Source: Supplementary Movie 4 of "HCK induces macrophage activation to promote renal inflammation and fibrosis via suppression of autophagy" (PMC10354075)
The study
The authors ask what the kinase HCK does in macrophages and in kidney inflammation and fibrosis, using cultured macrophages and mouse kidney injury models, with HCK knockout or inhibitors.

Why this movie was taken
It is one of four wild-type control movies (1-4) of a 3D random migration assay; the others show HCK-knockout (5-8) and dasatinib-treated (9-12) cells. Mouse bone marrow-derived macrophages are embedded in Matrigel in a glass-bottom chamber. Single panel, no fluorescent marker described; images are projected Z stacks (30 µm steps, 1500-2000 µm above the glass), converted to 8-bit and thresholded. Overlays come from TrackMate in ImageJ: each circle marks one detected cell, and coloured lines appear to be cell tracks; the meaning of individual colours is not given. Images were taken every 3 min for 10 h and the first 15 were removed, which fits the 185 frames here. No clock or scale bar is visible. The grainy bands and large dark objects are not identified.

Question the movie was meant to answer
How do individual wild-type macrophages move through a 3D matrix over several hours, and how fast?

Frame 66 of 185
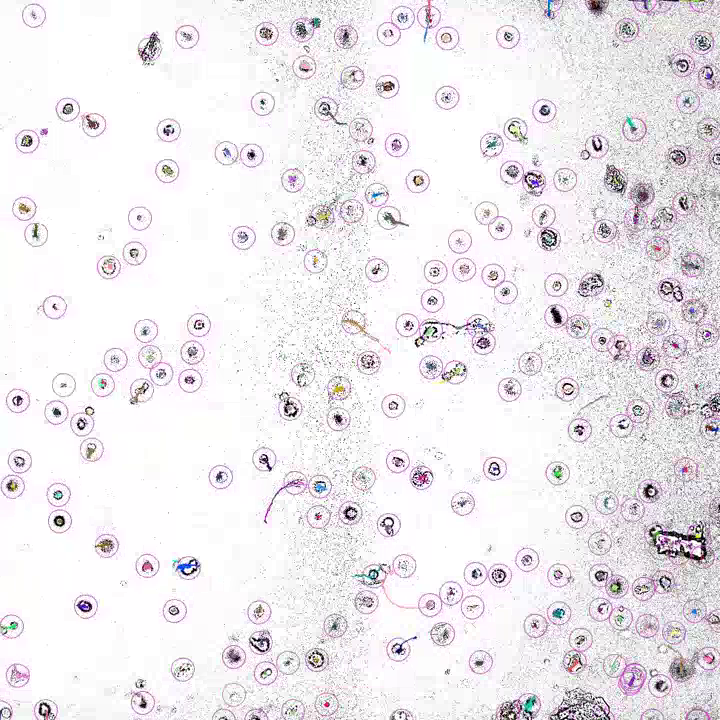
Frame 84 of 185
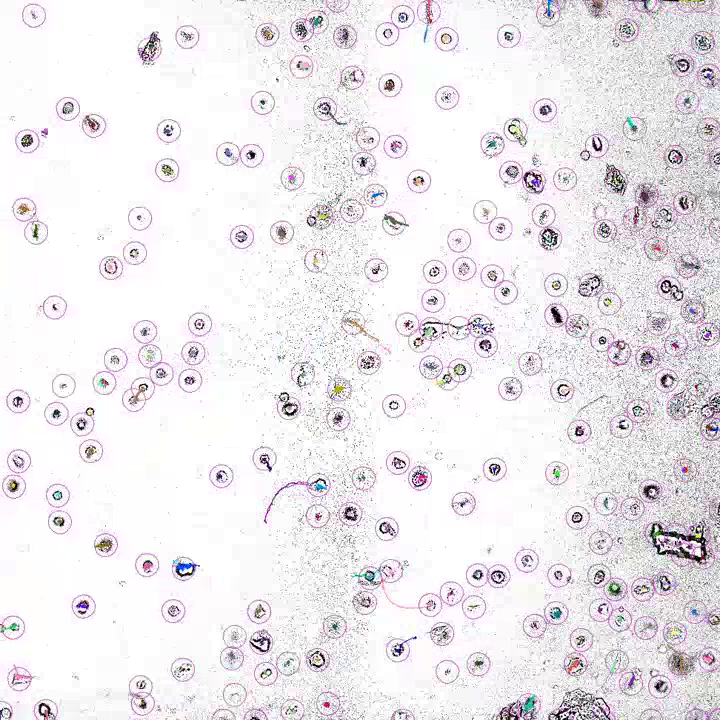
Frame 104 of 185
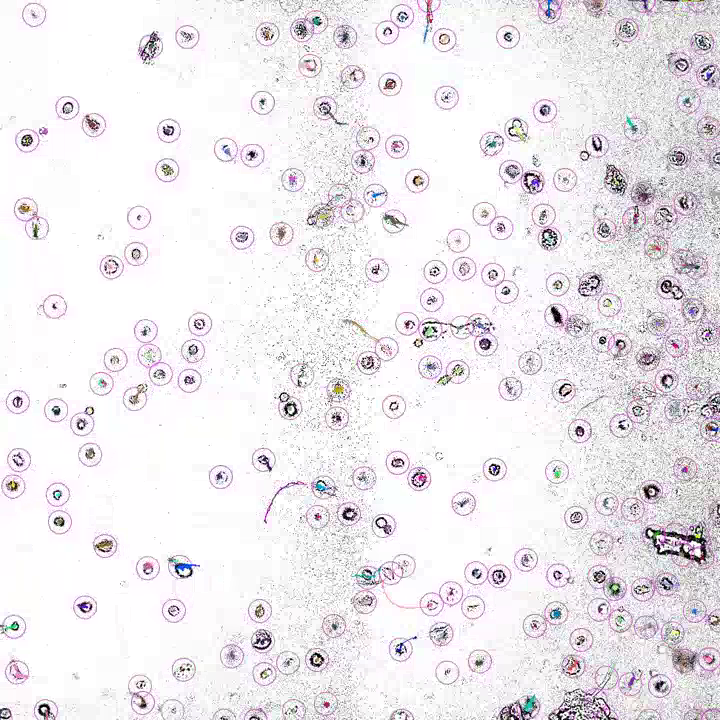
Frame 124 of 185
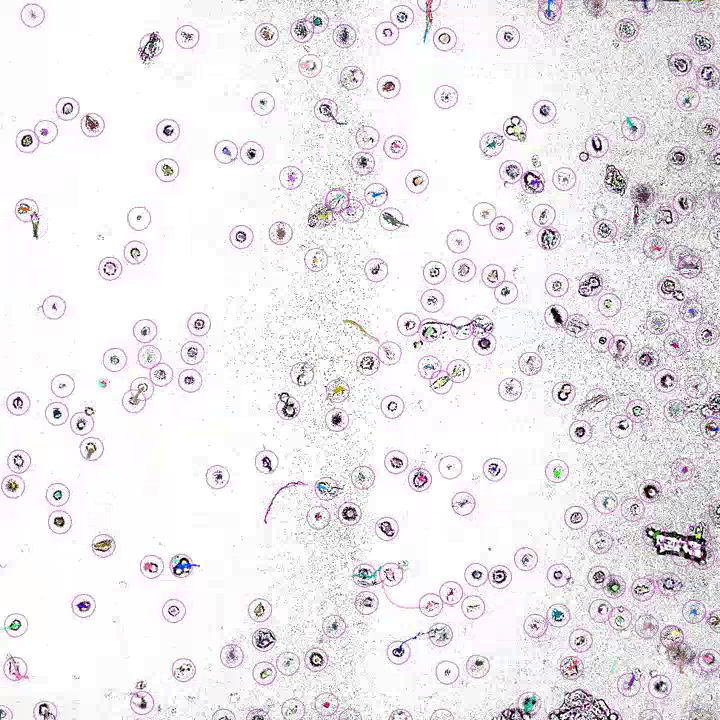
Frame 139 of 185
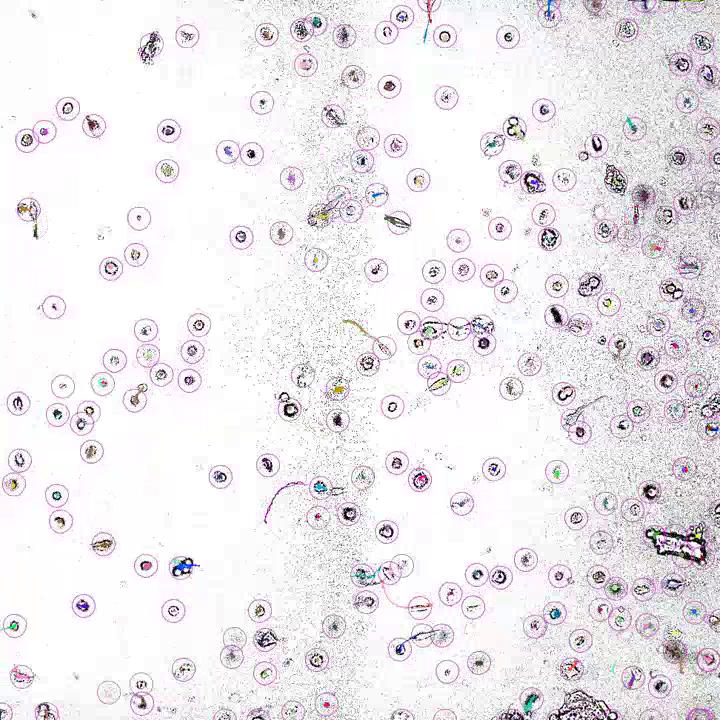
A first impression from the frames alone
Runs repeatedly end at another cell. Seen: the long-track cell reaches and overlaps a stationary neighbour. The spindle stops at a round cell and later leaves. The lower-edge cell stretches toward the same neighbour twice. The lower-middle migrator stalls where it overlaps a group. So four of the clearest movers pause or stop at another cell in a field with much empty gel. Inference: short-range attraction, contact-induced arrest, or channels already opened by the other cell could explain this, so 'random' migration may include cell-to-cell patrolling. Chance is a serious alternative in the crowded parts, and projection may create false contacts.

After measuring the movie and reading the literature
Macrophage runs end near cells by chance
A few macrophages seem to stop at other macrophages in this crowded, depth-flattened movie, but 48 tracked wild-type runs end no closer to cells than randomly turned runs would, and the clearest case goes past its neighbour and later comes back along the same route.

The first thing to say is what could not be tested: the movie is a flattened stack, so true contact between cells at the same depth cannot be checked. What follows is about projected positions.

The claim is that macrophage runs repeatedly end at another cell. The four named encounters are visible, but change on inspection. The long-track cell reaches a round neighbour and its circle disappears from frame 71 to 156. During that time a body appears on the far side of the neighbour and later withdraws. The simplest reading is that the cell slid past while the detector saw one spot. It then returned along its outbound curve and ended 53 px from any cell. The spindle lingers beside a round cell, then backs out. At the lower edge, the first process comes from the neighbour's side, not from the named cell. The lower-middle migrator does slow in a group.

Would chance give this? In this field 61% of random points lie within 25 px of a cell. Each run was rotated about its start, and its real end ranked among the rotated ends. Counting each cell once, 15 of 48 wild-type runs in four movies ended within 20 px of a cell, against 17.4 expected, and the mean rank was 0.497 +/- 0.045, which is chance. Simulated contact-seeking endings scored about 0.3. Fast steps did not aim at the nearest cell and slow steps were not closer to cells. The four named endings together give p = 0.43.

Some results lean the other way. Eight of 48 runs rank in the lowest tenth, with 4.8 expected, and half of those are in Movie 1. Power is only 0.31 if a quarter of cells seek others, and Movie 4 alone is too small to decide. Two of the four cells do linger. So a general tendency is not supported, but a minority one is not excluded.

Retracing is seen in 4 of 8 longer runs in Movie 4 and 1 of 5 in the knockout movie, but in 0 of 13 in the other wild-type movies. Its cause is untested. Macrophage tunnelling is known, as is path memory in epithelial cells.

The paper uses these movies for velocity only, and no supplement reports encounters. Chance proximity in a crowded projection is the best account.

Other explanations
(a) Reuse of a cell's own route or a gel channel: about 45% as the reason for the reversals in Movie 4; compatible with chance endings. For: 4 of 8 Movie 4 runs of at least 20 px came back at least halfway, inbound path a median 0.7-1.1 px from outbound; 1 of 5 in KO. Against: 0 of 13 such runs in WT Movies 1-3 (7, 1, 5); three of the four are only 21-25 px, where an anchored cell lengthening and shortening would look the same; no channel is imaged; coloured lines are overlays present from frame 1.
(b) Contact-induced arrest: about 12%. For: 2 of 4 named cells linger beside cells. Against: the long-track cell passes; no general slowing near cells.
(c) Short-range attraction or patrolling by a minority: about 8%. For: 8 of 48 low ranks vs 4.8 expected; the lower-edge pair meet along one line. Against: ends within 20 px 15 vs 17.4 expected; cosine about 0.
(d) Contact repulsion: about 5%. For: negative cosines in Movies 1, 3 and KO (-0.22, -0.15, -0.32). Against: ranks at chance; cosine +0.08 in Movie 4 and +0.24 in Movie 2.

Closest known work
Nearest opened: PMC5936769, which says podosome-forming macrophages degrade and compact dense matrix to form tunnels and paths, and that Hck loss reduces this mesenchymal migration. Same: elongated leukocytes in Matrigel. Differs: dendritic cells are its main subject; no encounter or retracing count.
PMC8257581 (opened): MDCK cells oscillate over their own footprints. Same: reversal on a used route. Differs: epithelial cells on flat tracks, chemical footprint.
PMC12264731 and PMC4509518 (search openings only): macrophage persistence in confinement; contact inhibition of locomotion in other cells.
Left as new: nothing established. Route retracing in Movie 4 (4 of 8 longer runs) would be a case of the tunnel/path-memory kind, and it did not recur in WT Movies 1-3.

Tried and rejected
Rotated-run null, with and without merging fragments of one cell: at chance both ways. Start versus end distance: no change. Heading toward nearest cell and slow-versus-fast distance: no effect. WT-versus-KO contrast: none, KO mean rank 0.495, 9 cells. Coloured lines as channels: rejected, they are overlays present before the cells move. Repeated or spliced frames in Movie 4: no sign, frame difference 10.9-12.6 throughout. Retracing as a general feature: not upheld, 0 of 13 in the other WT movies. Caveats: circles recovered from compressed video, not the authors' tracks; position interpolated where a circle is lost; no depth.

